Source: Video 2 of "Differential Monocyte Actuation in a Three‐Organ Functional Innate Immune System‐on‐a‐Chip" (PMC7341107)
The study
The authors build a pumpless chip holding human liver cells, iPSC-derived cardiomyocytes and skeletal muscle myotubes in separate chambers joined by channels. Human THP-1 monocytes are added to the shared serum-free medium (250,000 cells per mL), and the authors test how these cells and the organ modules respond to different drug treatments.

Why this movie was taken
It is one of four movies (days 1, 3, 5 and 7 after assembly) of THP-1 cells in control systems without drug; this one is day 3. Medium is driven by a rocking platform, stated for the system as 1 oscillation per minute at 1° tilt; whether the platform was rocking during filming is not stated. Inner surfaces were coated with albumin to limit cell sticking. No fluorescent marker is mentioned for this movie. The chamber is not named; the dark angled lines look like wiring of a patterned microelectrode array, which the system contains, but this is not confirmed. Frame interval and scale are not given.

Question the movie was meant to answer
On day 3, what do the THP-1 cells in the chip do: do they move, and if so how, or do they stay attached to surfaces?

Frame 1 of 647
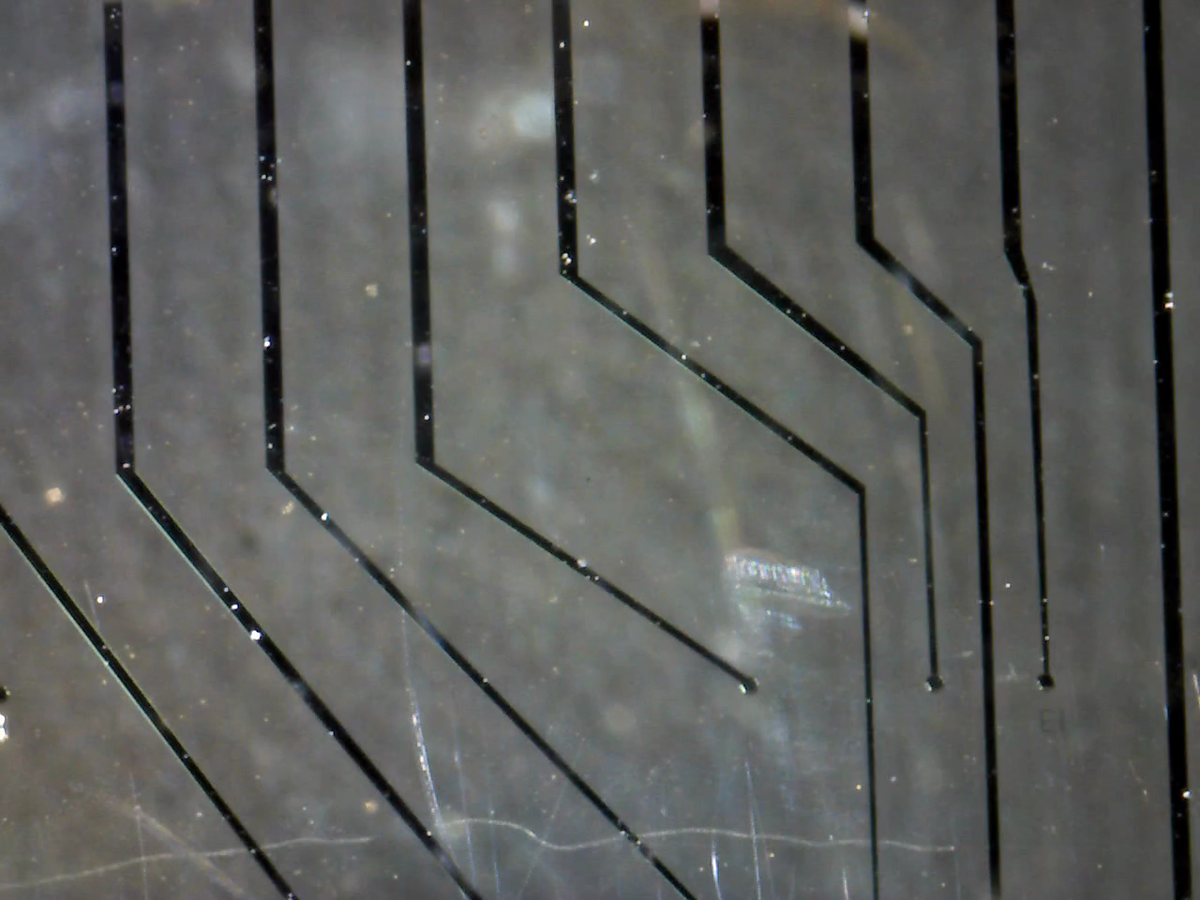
The circulating arm of this human multi-organ chip is a suspension of THP-1 monocytes, carried in the serum-free medium that also links liver cells, cardiomyocytes and skeletal myotubes. THP-1 is a leukaemia-derived monocyte line that normally grows as round, unattached cells. In other work, stimuli such as phorbol ester drive it toward a macrophage-like state in which the cells stick and spread. In the chip, tilting makes gravity push medium back and forth between modules, so unattached cells should be carried passively, while settled or adherent cells should stay put. The albumin coating favours the first outcome by masking surfaces that cells could grip. This drug-free control asks whether the monocytes are still mobile on day 3.

At the start, small bright points that are probably THP-1 cells, singly or in small clusters, lie scattered over the substrate. They show best against the dark tracks, likely electrode wiring, because of contrast, so their apparent concentration there need not mean preferred attachment. No spread cells or continuous tissue layer can be resolved, though at this magnification neither is excluded. Some points may be debris or fixed surface marks. One frame cannot separate floating from attached cells; coming displacement, its direction and whether neighbours share it will.

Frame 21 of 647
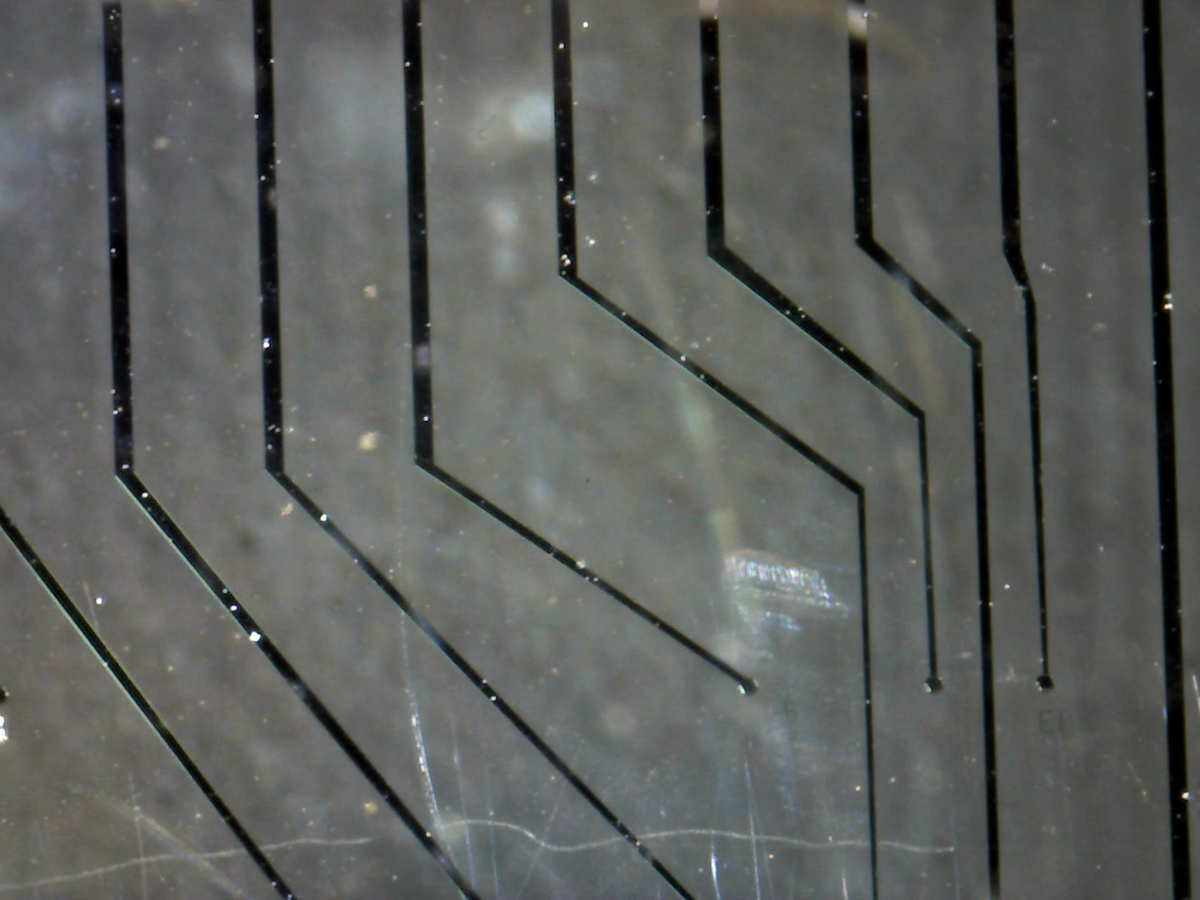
Medium flow is carrying suspended cells through the chamber on day 3, while many other bodies stay put. A large particle, probably a THP-1 aggregate, crosses two of the tracks and nearly reaches a third; a second clump follows upstream in much the same direction. Small points, probably single cells, drift the same way several times more slowly. Shared direction points to passive transport, not crawling, in which monocytes would steer individually. The slower bodies probably ride closer to the floor, where medium flowing past a wall is slowest.

The leading clump seems to hesitate and jump, but repeated images in the file can produce this, so it is not evidence of contact with the floor. Its flare over each track is contrast, not a cell response.

Many neighbouring points, including the brightest on a diagonal track, hold position despite this flow. They may be adherent cells, cells settled where drag is weak, or debris and surface marks; immobility alone does not prove adhesion.

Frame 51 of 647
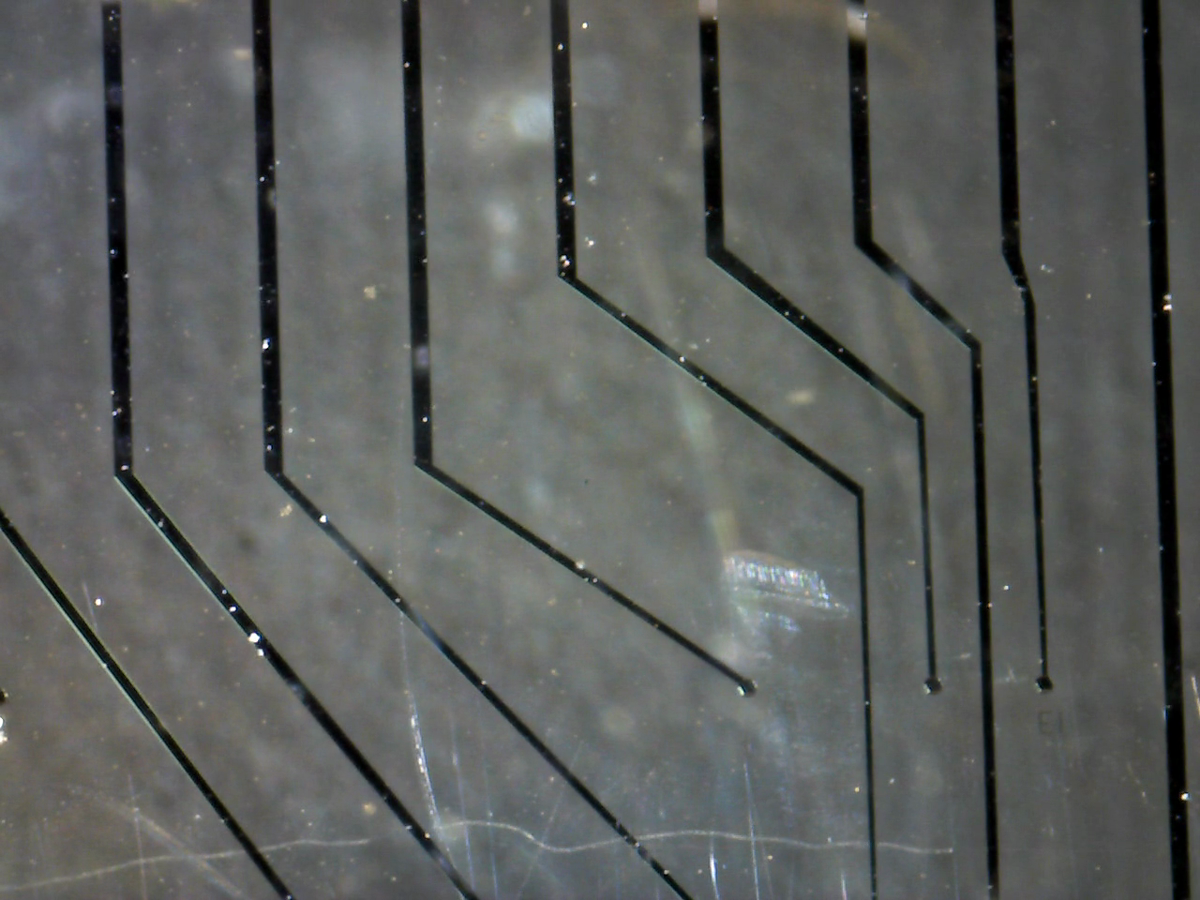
The medium flow is speeding up and carrying three separate clumps, probably THP-1 aggregates, in nearly the same direction. The leading clump passes the third track and then an oblique stretch of the next, covering nearly twice the distance per frame by the end. The clump behind it speeds up similarly, and a third enters upstream and follows. Small points, probably single cells, quicken too. Their shared acceleration favours a changing flow over independent crawling or individual release from the floor. Gravity-driven flow that builds with tilt could produce this, but rocking during filming is not established and no reversal has appeared.

A clump of similar size and appearance stays fixed close to the leader's path. If it is also cells, it may be attached, or resting on the floor where drag is too weak to dislodge it. The monocyte population therefore probably includes both mobile and retained aggregates on day 3. No large clump visibly stops, detaches or spreads.

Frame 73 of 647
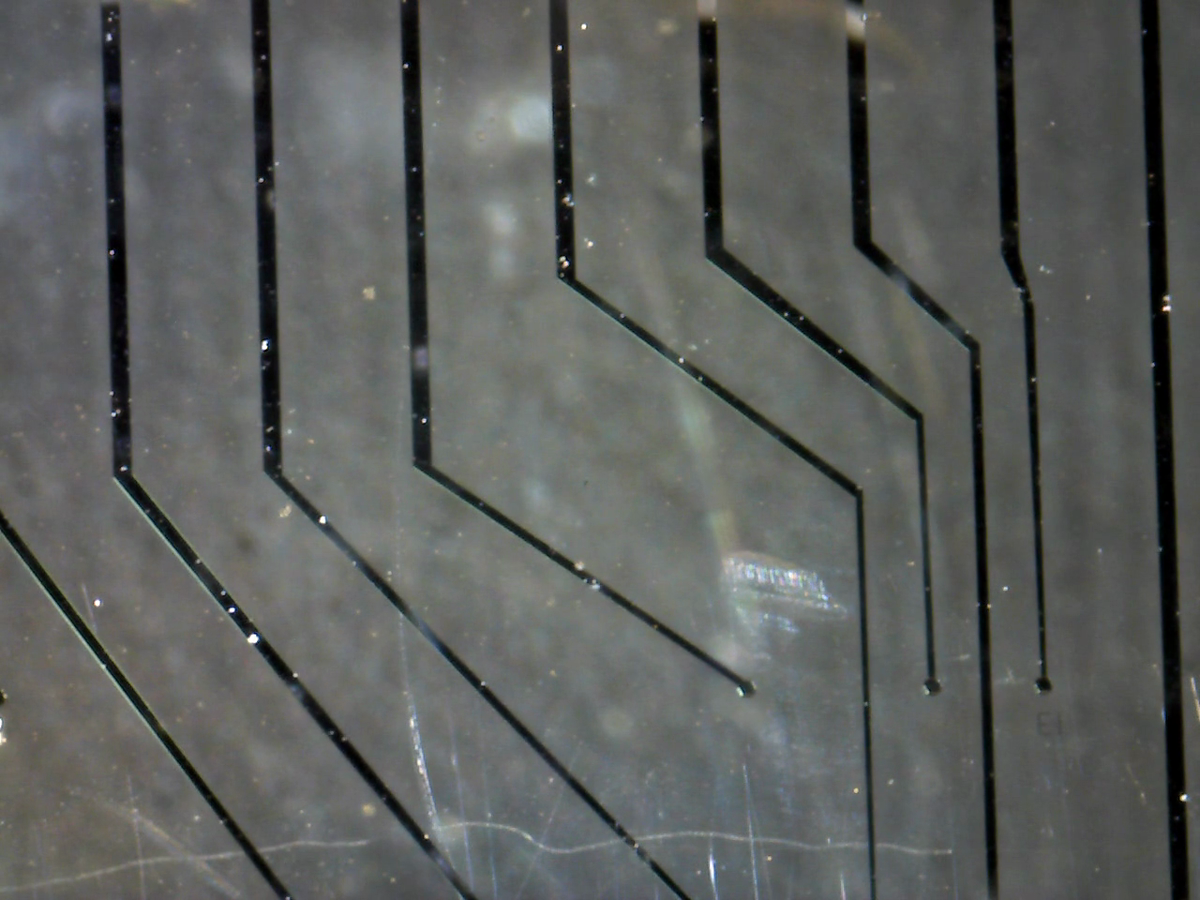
Medium flow keeps strengthening and carries the suspended aggregates on through the chamber. The leading clump, probably THP-1 cells, crosses the remaining tracks on a nearly straight path, now covering about 2% of the field width per frame, and leaves across the outermost track without being captured. Two upstream clumps follow the same way, and the small points, probably single cells, quicken as well. Bodies of very different size and position gaining speed together are being pushed by one flow; independent crawling or release from the floor would not synchronise them. Brief stutters shared by everything in view come from repeated images, not from the medium.

The leader looks compact in some frames and stretched along its path in others, which motion blur probably explains.

The retained points and the fixed clump do not join the stream. If they are cells, they are either attached or settled where shear is too weak to lift them. No large clump is captured or released, and no flow reversal is visible.

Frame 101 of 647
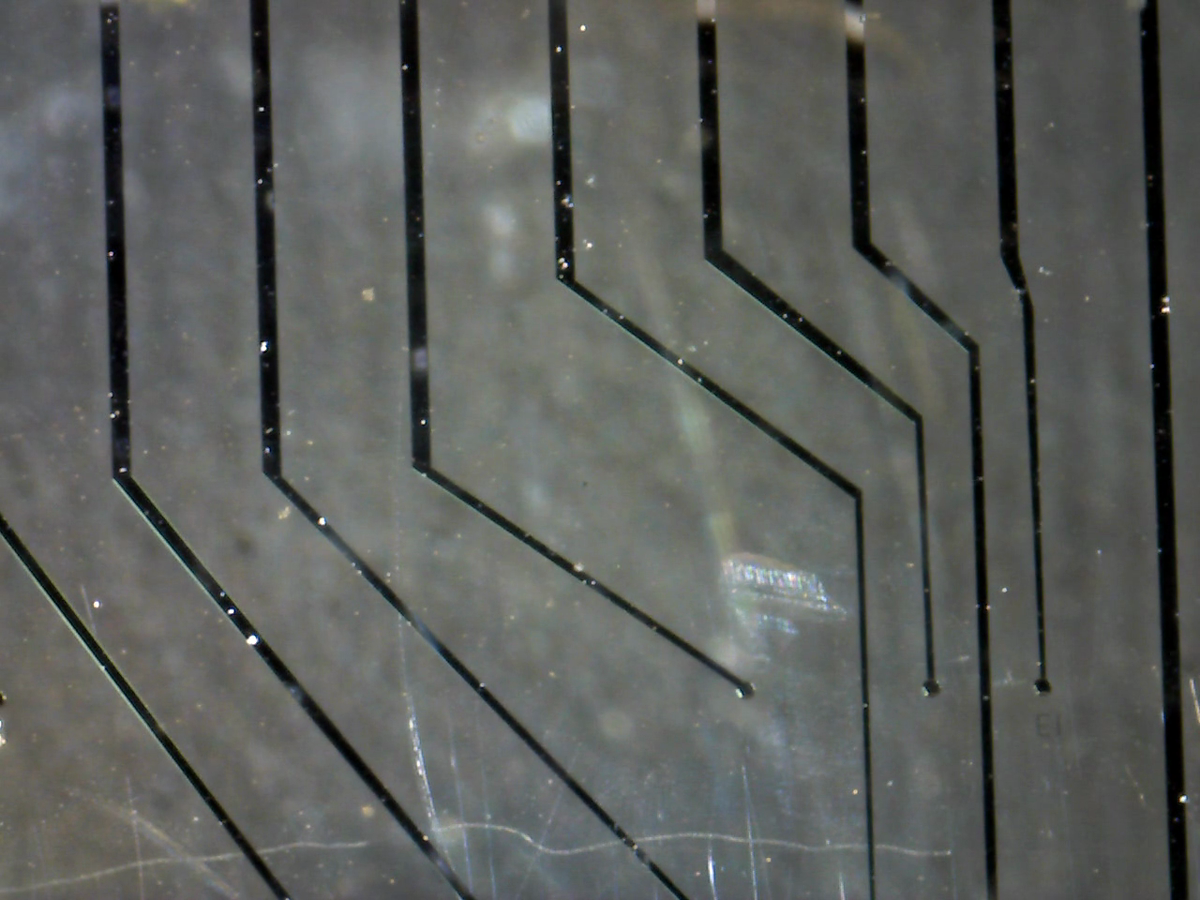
The outward flow is near its strongest and clears the two following aggregates, probably THP-1 cells, from the field. One crosses the next-to-outermost track, where it flares briefly, then leaves past the outermost one; the other runs along the upper edge and is close to leaving. Neither lodges. Small points, probably single cells or pairs, travel the same way at about a fifth of the aggregates' speed. They can be followed between tracks, and their pace stops rising and begins to ease. The large clumps are probably higher in the channel, where medium moves fastest, and the small bodies nearer the floor.

The cluster beside the bend of the fourth track and the bright point on the lower diagonal keep their positions. If these are cells, they show no measurable crawling or spreading over this interval, which is too short to rule out slow migration. No flow reversal is visible. No new large clump has followed, probably because aggregates arrive unevenly from upstream.

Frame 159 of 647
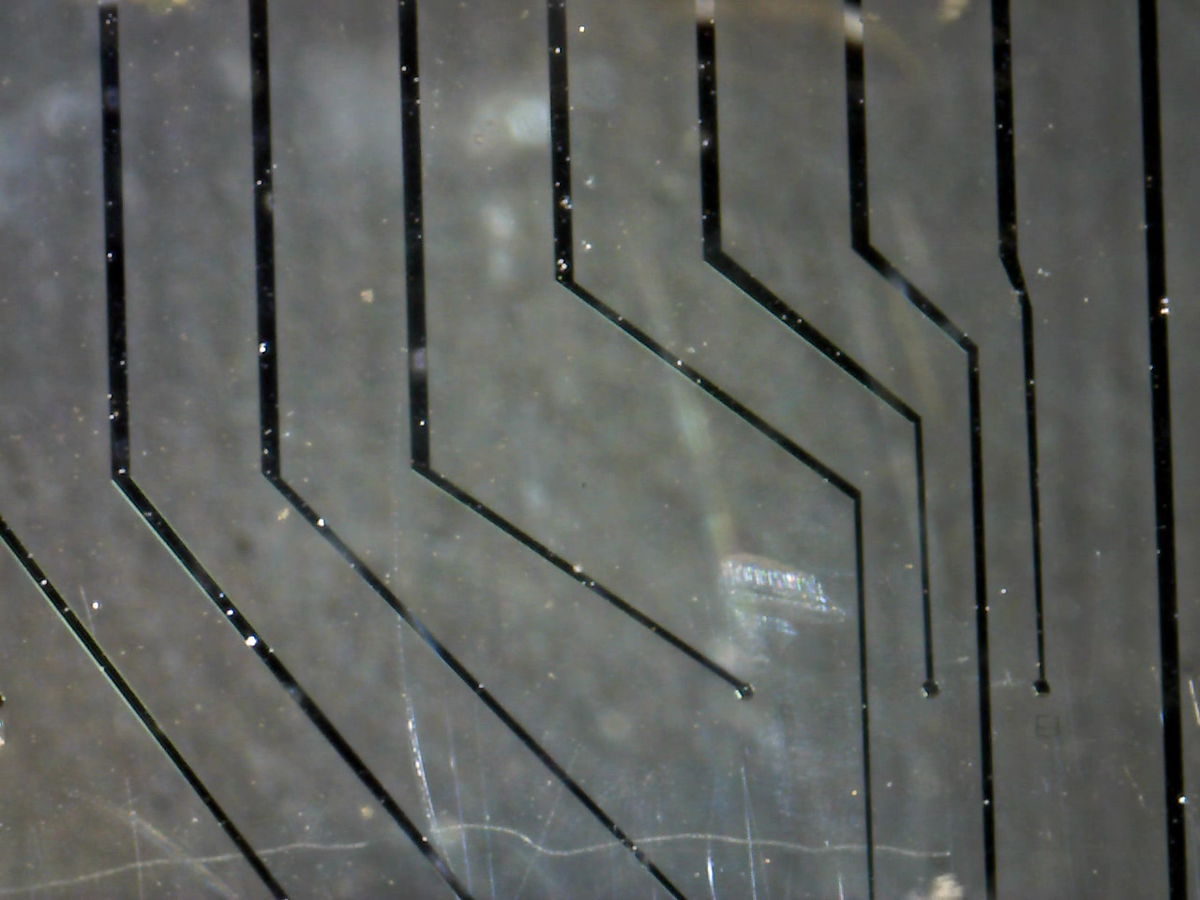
The outward flow is waning, and the suspended cells slow with it. Another large aggregate, probably clustered THP-1 cells, enters and crosses six tracks in the same direction as its predecessors. It keeps a similar pace across most of the field, then falls to little more than half of it. The small points, probably single cells, also lose about half their speed over the interval. Bodies of different size, spread over the whole field, slow together, so weakening flow explains this better than drag on one clump at a surface.

A second large clump comes in across the opposite edge of the field, well downstream, and also moves outward. Their arrival ends the lull, which fits uneven supply from upstream.

The cluster beside the fourth track's bend and the bright point on the lower diagonal hold their places. If cellular, they resist this flow without visible spreading or crawling. No reversal is seen.

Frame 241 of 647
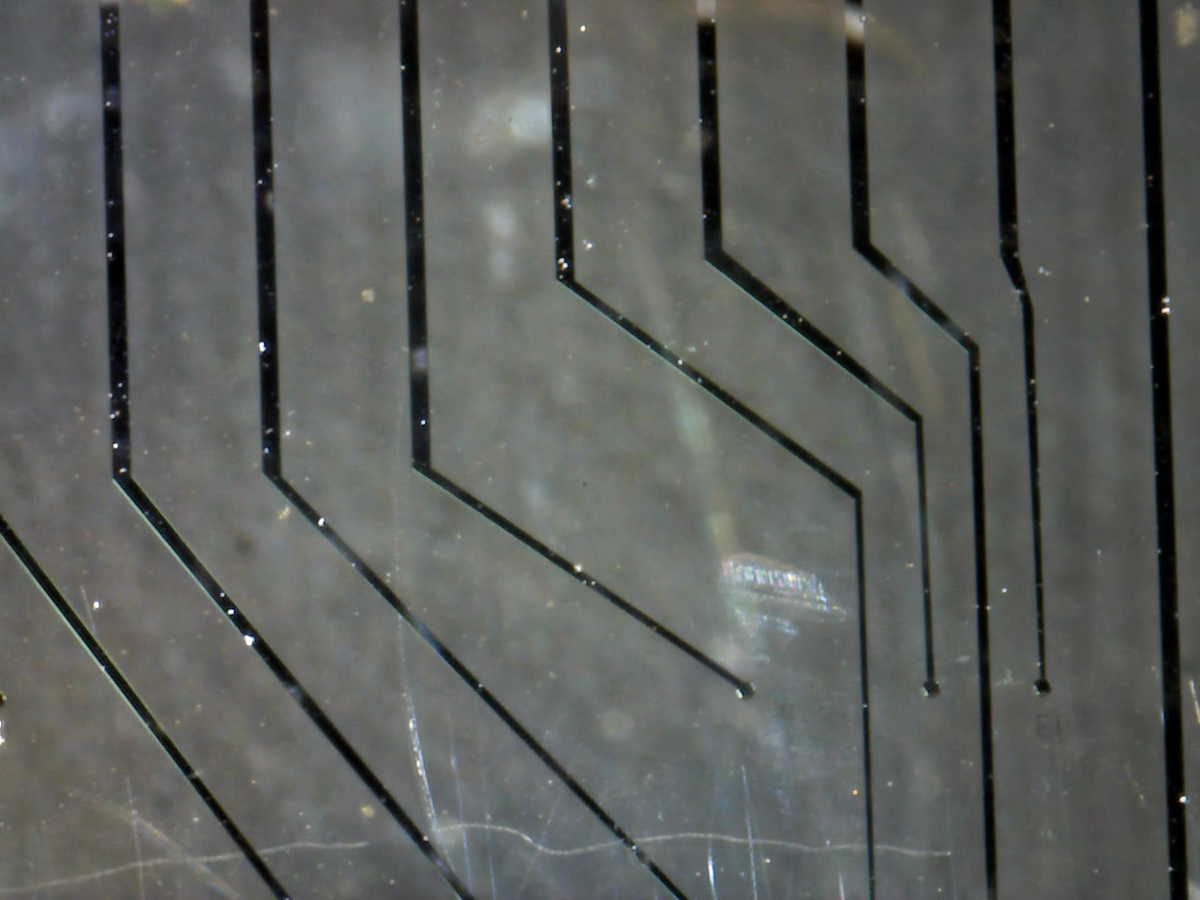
The outward flow dies away, stops near frame 212 and turns. The small points spread across the field, probably single THP-1 cells, slow together, stand almost still for about 20 frames, and then drift back the way they came. So general a turn can only be the medium reversing; crawling cells would not stop and turn in unison. It also fits a tilting platform.

The two large aggregates slow near the outermost track and slide to the edge of the field. The upper one hovers there, partly in view, and is starting back at the end; the body at the downstream margin is therefore probably the same clump returning.

One small body behaves differently. It comes to rest beside the second track's bend near frame 161, while its neighbours are still being carried, and stays after they have turned. It has probably touched down and been held, loosely or by adhesion.

The cluster at the fourth track's bend stays rigid, whereas the bright point on the lower diagonal and a bright pair on the second track start to lean with the new flow.

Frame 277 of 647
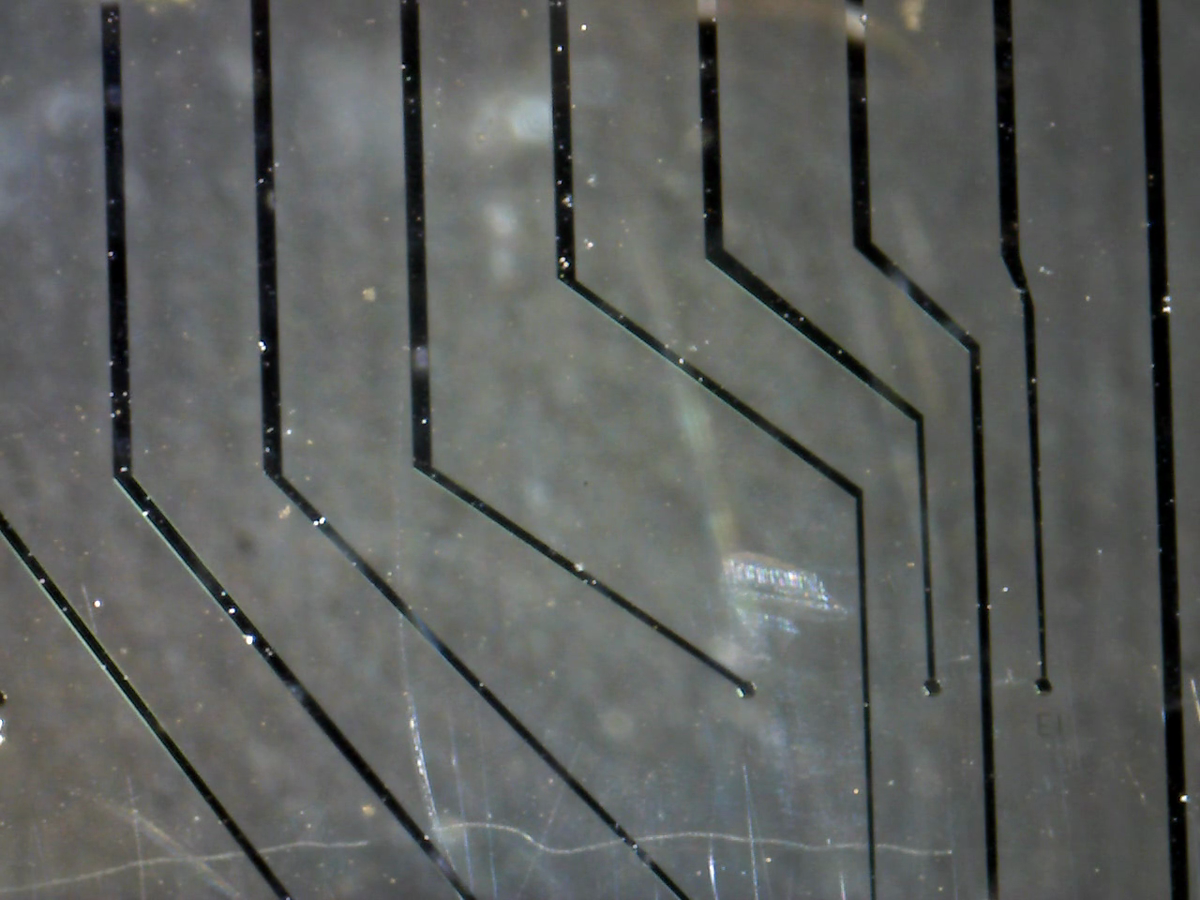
The return flow is gathering speed. The aggregate that waited at the downstream margin, probably clustered THP-1 cells, travels back across the outermost two tracks and covers about twice the distance per frame by the end. A second one re-enters on the same side, near the opposite edge, and moves back before slipping across that edge. These are very probably the two clumps just carried outward, since each returns close to where it went. The small points, probably single cells, quicken with them. A stop, a turn and a gradual acceleration fit a tilting platform driving passive transport both ways.

The retained bodies now tell themselves apart. The cluster by the fourth track's bend does not shift. The bright point on the lower diagonal and a bright pair on the second track have tipped over with the return flow while keeping their places, and a small body beside the bright point on the second diagonal is drawn about its own width away. These are probably soft or loosely tethered bodies exposed to the flow, not surface marks. The body held beside the second bend remains.

